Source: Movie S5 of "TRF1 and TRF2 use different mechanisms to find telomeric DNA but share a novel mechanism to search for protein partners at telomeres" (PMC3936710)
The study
The authors use single-molecule fluorescence imaging to ask how the purified human telomere proteins TRF1 and TRF2 behave on telomeric (TTAGGG repeat) and nontelomeric DNA. There are no cells: DNA is stretched between poly-L-lysine-coated silica beads as a "tightrope" held off the surface, and filmed without buffer flow.

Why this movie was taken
It is an additional control using a substrate with few telomeric repeats. Linear 5,994 bp pieces (about 2 µm), each with only 10 TTAGGG repeats (Tel10), were ligated end to end; the main substrate, T270, has 270 repeats per 5.4 kb piece. His-tagged TRF2 is labelled with red (655 nm) or green (565 nm) quantum dots, so spots report labelled TRF2; yellow is red and green overlapping. The DNA is probably unstained. Ionic strength 125 mM. One panel, oblique-angle fluorescence, camera at 20 frames per second, real time, 49 s. The green bar is the scale bar, stated as 1 µm.

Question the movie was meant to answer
Where along the ligated Tel10 DNA is TRF2 found, and how do the labelled molecules behave over time?

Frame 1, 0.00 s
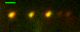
TRF2 is a shelterin protein that helps protect chromosome ends. It works as a homodimer: each subunit's Myb domain reads TTAGGG duplex, while its basic N-terminal region can hold DNA with little sequence preference. A protein like this must find short targets within much unrelated sequence, generally by combining binding from solution with sliding along the DNA. Here purified TRF2 carries 655 nm or 565 nm quantum dots on suspended DNA whose telomeric tracts are only about 60 bp, recurring roughly every 2 µm. The test is whether so few repeats can position and hold TRF2, or whether it wanders over the nontelomeric stretches.

TRF2 already occupies five places along one line, which marks the unseen DNA. Three bright sites carry both labels, so each holds at least two dots; these could sit on the two subunits of one dimer or on several dimers. The sites lie about 1.9 and 1.65 µm apart, close to one ligated unit. The two dim sites carry mainly the 655 nm label; the farther is about 1.9 µm from the nearest bright site, but the nearer falls between, about 1.15 µm out, and may be on nontelomeric DNA. Spacing suggests Tel10 tracts without proving it, and one frame cannot separate held from sliding TRF2.

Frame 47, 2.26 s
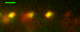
TRF2 now shows two behaviours on the same DNA: molecules that stay at regularly spaced sites and molecules that probably slide between them. The dim 655 nm-labelled TRF2 starts about 1.15 µm beyond the third bright site, vanishes for about 0.4 s, returns about 1.4 µm out, then closes to about 0.45 µm by 1.6 s and ends as a shoulder on that site. Covering roughly 0.9 µm, nearly 3 kb, in one second without flow suggests thermally driven sliding, supporting its earlier placement on nontelomeric DNA. The gap is probably dot blinking, although unbinding and replacement is possible.

The three bright sites and the farthest dim one stay put, as expected if Tel10 tracts retain TRF2. At the middle site, 655 nm signal moves about 0.4 µm toward the first site at 1.6–1.9 s, closes up, then separates again, while the 565 nm label stays. This suggests that one TRF2 there is stepping off the held position and back, although a new arrival while the original dot blinked would look similar. Temporary single-label losses at the other bright sites fit blinking, and the blurred off-line patches are probably unbound dots in solution.

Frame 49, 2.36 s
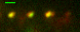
TRF2 at the three bright sites stays bound, while the unbound material around it turns over within a tenth of a second. The diffuse dual-label patch beside the first site is gone one 50 ms frame later, without the bound TRF2 moving. That speed and its off-line position fit a freely diffusing dot, or TRF2–dot complex, passing through the focal region, rather than protein leaving the DNA.

The broad 655 nm haze beside the middle site has also cleared, so that part was probably a passing dot. What remains is a compact 655 nm signal centred only about 0.1 µm inward of the 565 nm label. The 655 nm-labelled TRF2 that stepped away on the DNA line a moment ago is therefore probably back beside the held one; the clearing of the haze does not argue against those steps.

The mobile TRF2 remains about 0.4 µm from the third site, still a shoulder on it, so it has not clearly merged with the TRF2 held there. The farthest TRF2 is fainter amid diffuse 655 nm haze, and one dim frame cannot show unbinding.

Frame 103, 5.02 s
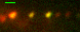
TRF2 appears to move between neighbouring held sites by sliding along the DNA. A 655 nm-labelled molecule leaves the middle site, lies about 0.45 µm away by 2.8 s, halfway to the first site by about 3.2 s, and touches the first site near 3.5 s. It then swings back out to about 1.1 µm at 4.0 s and rejoins the site by about 4.4 s. The middle site loses nearly half its 655 nm signal as the traveller goes, which supports a real departure. If this is one molecule, it crossed about 1.9 µm, roughly 6 kb, in under a second without leaving the DNA line. Dropouts of about 0.1 s around 3.15 and 3.35 s leave little room for replacement by another TRF2.

The other mobile TRF2 merges with the third site by 2.80 s, emerges near 3.8 s and retreats to about 0.9 µm, so reaching a presumed Tel10 tract does not guarantee capture. Such reversal without flow fits diffusion. All three bright sites and the farthest TRF2 remain in place. The first site's 655 nm gain began before the traveller arrived, so blinking or passing dots probably contribute.

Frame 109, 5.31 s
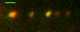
TRF2 at the first site now appears as at least two dots side by side rather than one compact cluster. The 565 nm label lies at the outer edge, while the strongest 655 nm signal lies roughly 0.2 µm closer to the middle site. That gap, about 600 bp, is much longer than a 60 bp tract, so both probably cannot sit on one Tel10 tract. Label misregistration is unlikely, since the third site shows no matching offset. The inner molecule may be the earlier traveller, paused on flanking DNA, but blinking of an outer 655 nm dot could also have exposed the 565 nm edge.

The mobile TRF2 beyond the third site wavers between about 1.1 and 0.8 µm from it, consistent with short diffusive steps in both directions, while the farthest TRF2 holds its position. The middle site's TRF2 also stays put; both of its labels dim together, so this is more likely the DNA shifting in focus than two dots blinking at once. The off-line patches change or clear within a few frames, as expected for unbound dots.

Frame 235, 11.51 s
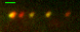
The mobile TRF2 beside the first site makes repeated excursions along the DNA while the TRF2 at the held sites stays put. A 655 nm-labelled molecule swings inward to about 0.9–1.0 µm at 5.7–6.4 s, about 0.5 µm at 7.1–7.4 s, about 0.8 µm at 8.8–9.3 s, and more than 1 µm at 11.4–11.5 s, rejoining the site in between. These reversals without flow support diffusion over nontelomeric DNA with only brief pausing at the site. Because the site's inner edge keeps extra 655 nm signal during the excursions, my suggestion that the inner molecule was the traveller is weakened: a second 655 nm-labelled TRF2 probably remains there.

The other mobile TRF2 wanders between about 0.5 and 1.3 µm beyond the third site until 8.2 s, then is no longer seen. By 8.7 s the farthest TRF2 has gained about 60% in 655 nm signal and a shoulder about 0.3 µm toward the third site. The slider was therefore probably retained beside it, although blinking of a separate dot remains possible. The middle and third sites lose and regain 655 nm signal without moving, which fits blinking.

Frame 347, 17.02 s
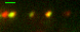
The first site loses its traveller and then gains 565 nm-labelled TRF2, while the site itself stays occupied. The traveller is last seen separate at 11.6 s. The site's 655 nm signal then drops by about a quarter and its centre shifts outward, so the traveller has probably gone or darkened rather than merged. A brief 655 nm rise at the middle site at 11.7 s could mean that it slid there. Near 13.1 s the first site's 565 nm signal jumps by nearly half between consecutive measurements and stays high: another labelled TRF2 landed, or a dark dot recovered. From 16.04 to 16.23 s some 565 nm signal extends about 0.6 µm inward, then returns.

From 16.83 s 655 nm signal bulges outward, and by 17.02 s a bright 655 nm-labelled TRF2 sits about 0.65 µm beyond the site on the DNA line, so DNA probably continues there. Only the site's inner 655 nm signal remains strong, so the molecule probably came from its outer position and need not have passed a bound TRF2. Binding from solution is still possible.

The farthest TRF2 broadens toward the third site at about 14.3–16.4 s, which supports a second molecule beside it. The middle and third sites retain TRF2 despite fluctuating labels.

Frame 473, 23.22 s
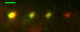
TRF2 settles back onto the four held positions, and no mobile molecule is clearly resolved between them in this interval. The 655 nm-labelled TRF2 beyond the first site is gone within about 0.1 s. The site's own 655 nm signal recovers at the same moment, so it probably slid back, although unbinding, blinking or sliding out of view would look similar. Another brief 655 nm bulge on the same side and on the DNA line at 18.5 s gives slight further support to DNA continuing there, though passing dots are also possible.

At the first site, 655 nm signal on the inner edge nearly vanishes at 19.09 s and returns in the same place by 20.12 s. This supports a second TRF2 retained on flanking DNA with a blinking dot, although brief unbinding and rebinding would look alike. The site keeps the higher 565 nm level it gained earlier. The middle site loses its 655 nm signal while the 565 nm-labelled TRF2 stays, then regains it by 21.15 s.

The farthest TRF2 also stays put, so positions outlast label fluctuations, as expected if the presumed Tel10 tracts retain TRF2.

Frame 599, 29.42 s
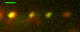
TRF2 stays at all four positions for another six seconds, and the first site's separate blinks now reveal more of its make-up. At 27.35 s the outer part loses nearly all its 655 nm signal but keeps its 565 nm label, while the inner 655 nm signal persists; the outer signal is back by 28.39 s. With the inner loss at 19.09 s, this points to at least three dots: one of each label at the outer position, possibly on one dimer, and a second 655 nm one on a separate TRF2 about 0.2 µm inward. Outer blinking therefore explains the exposed 565 nm edge I puzzled over, but the two-position arrangement stands.

The middle site's 655 nm signal drops and returns twice without displacement, again favouring blinking over repeated exchange. The farthest TRF2 is broadened toward the third site for a second or more around 25–26 s and again after 28 s. Its extra 655 nm signal lies about 0.3 µm inward, as it did earlier, so a second TRF2 probably lingers there.

From about 27 s a faint 565 nm-labelled TRF2 shifts back and forth between the middle and third sites, mostly 0.5–1 µm from the middle one. It is dim, but it stays on the DNA line, so sliding over nontelomeric DNA has probably resumed.

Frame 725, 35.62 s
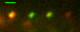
A bright 655 nm-labelled TRF2 leaves the middle site and comes back while TRF2 keeps all four positions. It appears about 0.5 µm toward the first site at 33.95 s, reaches about 1.2 µm at 34.2 s, and is on the middle site again by 34.5 s. It steps out about 0.4 µm once more at 35.0–35.2 s, then is lost by 35.5 s. The 565 nm-labelled TRF2 stays put throughout. Diffusion of one molecule fits these reversals, but it is brighter than the site's earlier 655 nm signal, so it may be a new arrival.

At the first site about a third of the 565 nm signal is lost abruptly near 31.75 s and does not return by 35.62 s. This undoes the rise seen at 13 s, so one extra labelled TRF2 probably left after some 18 s, or its dot entered a long dark state.

The faint 565 nm signal between the middle and third sites persists to about 32.2 s, by which time another lies up to 0.5 µm beyond the third site. Both are visible together, so they are separate molecules rather than one hopping past held TRF2. The outer one then ranges to about 1.2 µm and is back near the third site by 34.5 s.

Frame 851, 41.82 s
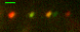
A 565 nm-labelled TRF2 now resolves as a separate mobile molecule beyond the third site, making the faint slider more convincing. It lies about 1.0 µm out at 36.0 s and 0.75 µm at 36.65 s, returns to within about 0.25 µm a second later, then moves out again to about 0.6 µm by 39.75 s and stays near there. Reversals of up to 0.5 µm (about 1.5 kb) along the DNA line fit diffusion on nontelomeric DNA. The third site keeps its own 565 nm signal during most of this, so the slider is probably not the held TRF2 stretching away. Faint 565 nm signal also appears about 0.5 µm beyond the middle site at 38.2–39.2 s. At 39.16 s it is visible together with the slider on the far side of the third site, so this is probably another molecule rather than one that passed the held TRF2.

At the first site 565 nm signal dips and partly recovers several times, but never regains the level it held before 31.75 s. Blinking explains the dips, while the lasting loss still allows unbinding of one TRF2. Bright spots on the DNA line beyond this site at 35.7–36.0 s again hint that DNA continues there. TRF2 holds all four positions throughout.

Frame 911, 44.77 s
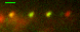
The 565 nm-labelled TRF2 beyond the third site explores much more of the nontelomeric stretch than before, still without settling. It moves in from about 0.6 to 0.45 µm from the third site by 42.31 s, is back near 0.7 µm by 42.6 s, and fades at 42.80–42.90 s, probably by blinking. It reappears at 0.7–0.8 µm, then moves about half a micrometre outward between 43.7 and 44.1 s, and by 44.28–44.77 s a faint signal lies about 1.3 µm out, nearer the farthest TRF2. If this is one molecule, its steps suggest diffusion of roughly 0.05–0.1 µm²/s. It is dim, so replacement by another TRF2 remains possible. It is not seen passing either held TRF2, consistent with confinement between them.

TRF2 keeps all four positions. The first site's 565 nm signal returns after a dip at about 41.9 s, but only to the reduced level it has had since 31.75 s, so loss of one labelled TRF2 then remains possible. The middle site's 655 nm signal also drops out and returns in place, which favours blinking.

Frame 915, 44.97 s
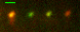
TRF2 holds all four positions while the unbound material around it is replaced within 50 ms. The large 655 nm haze beside the first site clears in one frame, a 565 nm patch appears and goes, and by 44.97 s a 655 nm streak extends from the site across the DNA line rather than along it. That direction and speed fit a dot in solution passing by, although a landing or departing TRF2 cannot be excluded. The first site's brightening in both labels began before the streak appeared, so recovery from blinking probably contributes.

The faint 565 nm-labelled slider is no longer resolved, while the farthest TRF2 gains some 565 nm signal. Perhaps the slider reached it, but crossing the remaining 0.55 µm or so in one frame would be far faster than my rough diffusion estimate allows. Blinking or unbinding of the slider, with a separate 565 nm dot at the farthest site, is at least as likely.

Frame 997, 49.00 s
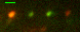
TRF2 ends the movie as it began, held at four positions while other TRF2 molecules explore the DNA between them. A 565 nm-labelled TRF2 now appears on the middle site's inner side: about 0.3 µm toward the first site at 45.65 s, unresolved at 46.29 s, about 0.6 µm out at 46.9–47.4 s, then back at the site by about 47.9 s. The middle site keeps its own 565 nm signal throughout, so this is probably a second slider or newly landed TRF2 rather than movement of the held one.

Faint 565 nm signal also returns beyond the third site from about 46.2 s. It starts 1.3–1.5 µm out, close to where the earlier slider was lost, then wanders between about 0.9 and 1.5 µm and lies near 0.4 µm at 49.00 s. The slider may have blinked off there or paused at the farthest site; the movie cannot separate these.

The first site's 565 nm signal jumps back toward its pre-31.75 s level from 46.95 to 47.75 s, so a long dark state may explain the earlier loss, though brief rebinding would look alike. Held spacings of about 1.9, 1.7 and 1.9 µm after 49 s support retention at Tel10 tracts and diffusion elsewhere, although the repeats themselves were never imaged.

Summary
TRF2 is a dimer whose Myb domains recognise TTAGGG repeats and whose basic N-terminal region adds non-specific electrostatic binding to DNA [PMC10838314], so it can search a duplex for short targets. Here TRF2 remained at four positions along the unseen DNA from 0 to 49 s, about 1.9, 1.7 and 1.9 µm apart. Most label losses there recovered in place, which fits quantum-dot blinking better than exchange. One longer change, a gain of 565 nm signal at the first site from 13.1 to 31.75 s, could be binding and release or a long dark state.

Other TRF2 moved between held sites without flow. A 655 nm-labelled molecule neared the third site by 1.6 s, merged, retreated, and wandered until 8.2 s, when the farthest site gained signal. Another left the middle site at about 2.7 s, reached the first site by 3.5 s and made excursions until 11.6 s. Between 18 and 27 s almost no sliding was resolved. Faint 565 nm-labelled molecules then moved between the middle and third sites (27–32 s), beyond the third site (from 32 s) and beside the middle site (from 45.65 s). A bright 655 nm-labelled one made a round trip from the middle site at 33.95–34.5 s. The tracks suggest diffusion of about 0.05–0.1 µm²/s, although blinking means each may combine several molecules.

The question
TRF2 is found mainly at four long-lived positions, with a mobile minority between them. The mean spacing, about 1.83 µm, matches a 5,994 bp unit at the roughly 90% extension reported for such tightropes [PMC5777247], as expected if each position is a Tel10 tract. Frames at 0.00, 23.22 and 49.00 s show the persistent positions; 0.00 and 5.02 s show a 655 nm-labelled molecule between the third and farthest sites, and 41.82 s a 565 nm-labelled one.

The answer is partial. Retention and movement are clear, but the repeats were not imaged, four positions give only three spacings, and blinking hides identities. Many residence times probably exceed 49 s but cannot be measured.

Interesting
First, the first site appears to hold at least three dots in two positions about 0.2 µm apart (5.31, 19.09, 27.35 s), and the farthest site shows a similar inner shoulder after 8.7 s. TRF2 could be held on flanking DNA beside an occupied tract, or two tracts could lie close together at an inverted ligation junction. Confidence is moderate. Marking the repeats, or ligating units in one orientation only, would test this.

Second, mobile TRF2 reaches held sites and leaves again (2.80, 3.5, about 9.4 s), yet one probably stayed at the farthest site from 8.7 s. An occupied short tract may lack room for another dimer, or capture may be inefficient. Confidence is moderate that contact does not ensure capture, low for the cause. Lower TRF2 concentrations and vacant tracts would test it.

Third, no slider was clearly seen to pass a held site: at 32.17 and 39.16 s faint molecules on both sides of the third site were visible together. Bound TRF2 may obstruct sliding, but confidence is low, because tracks are few and the dots add bulk. Longer tracks with smaller, non-blinking labels, compared with DNA lacking repeats, would test it.

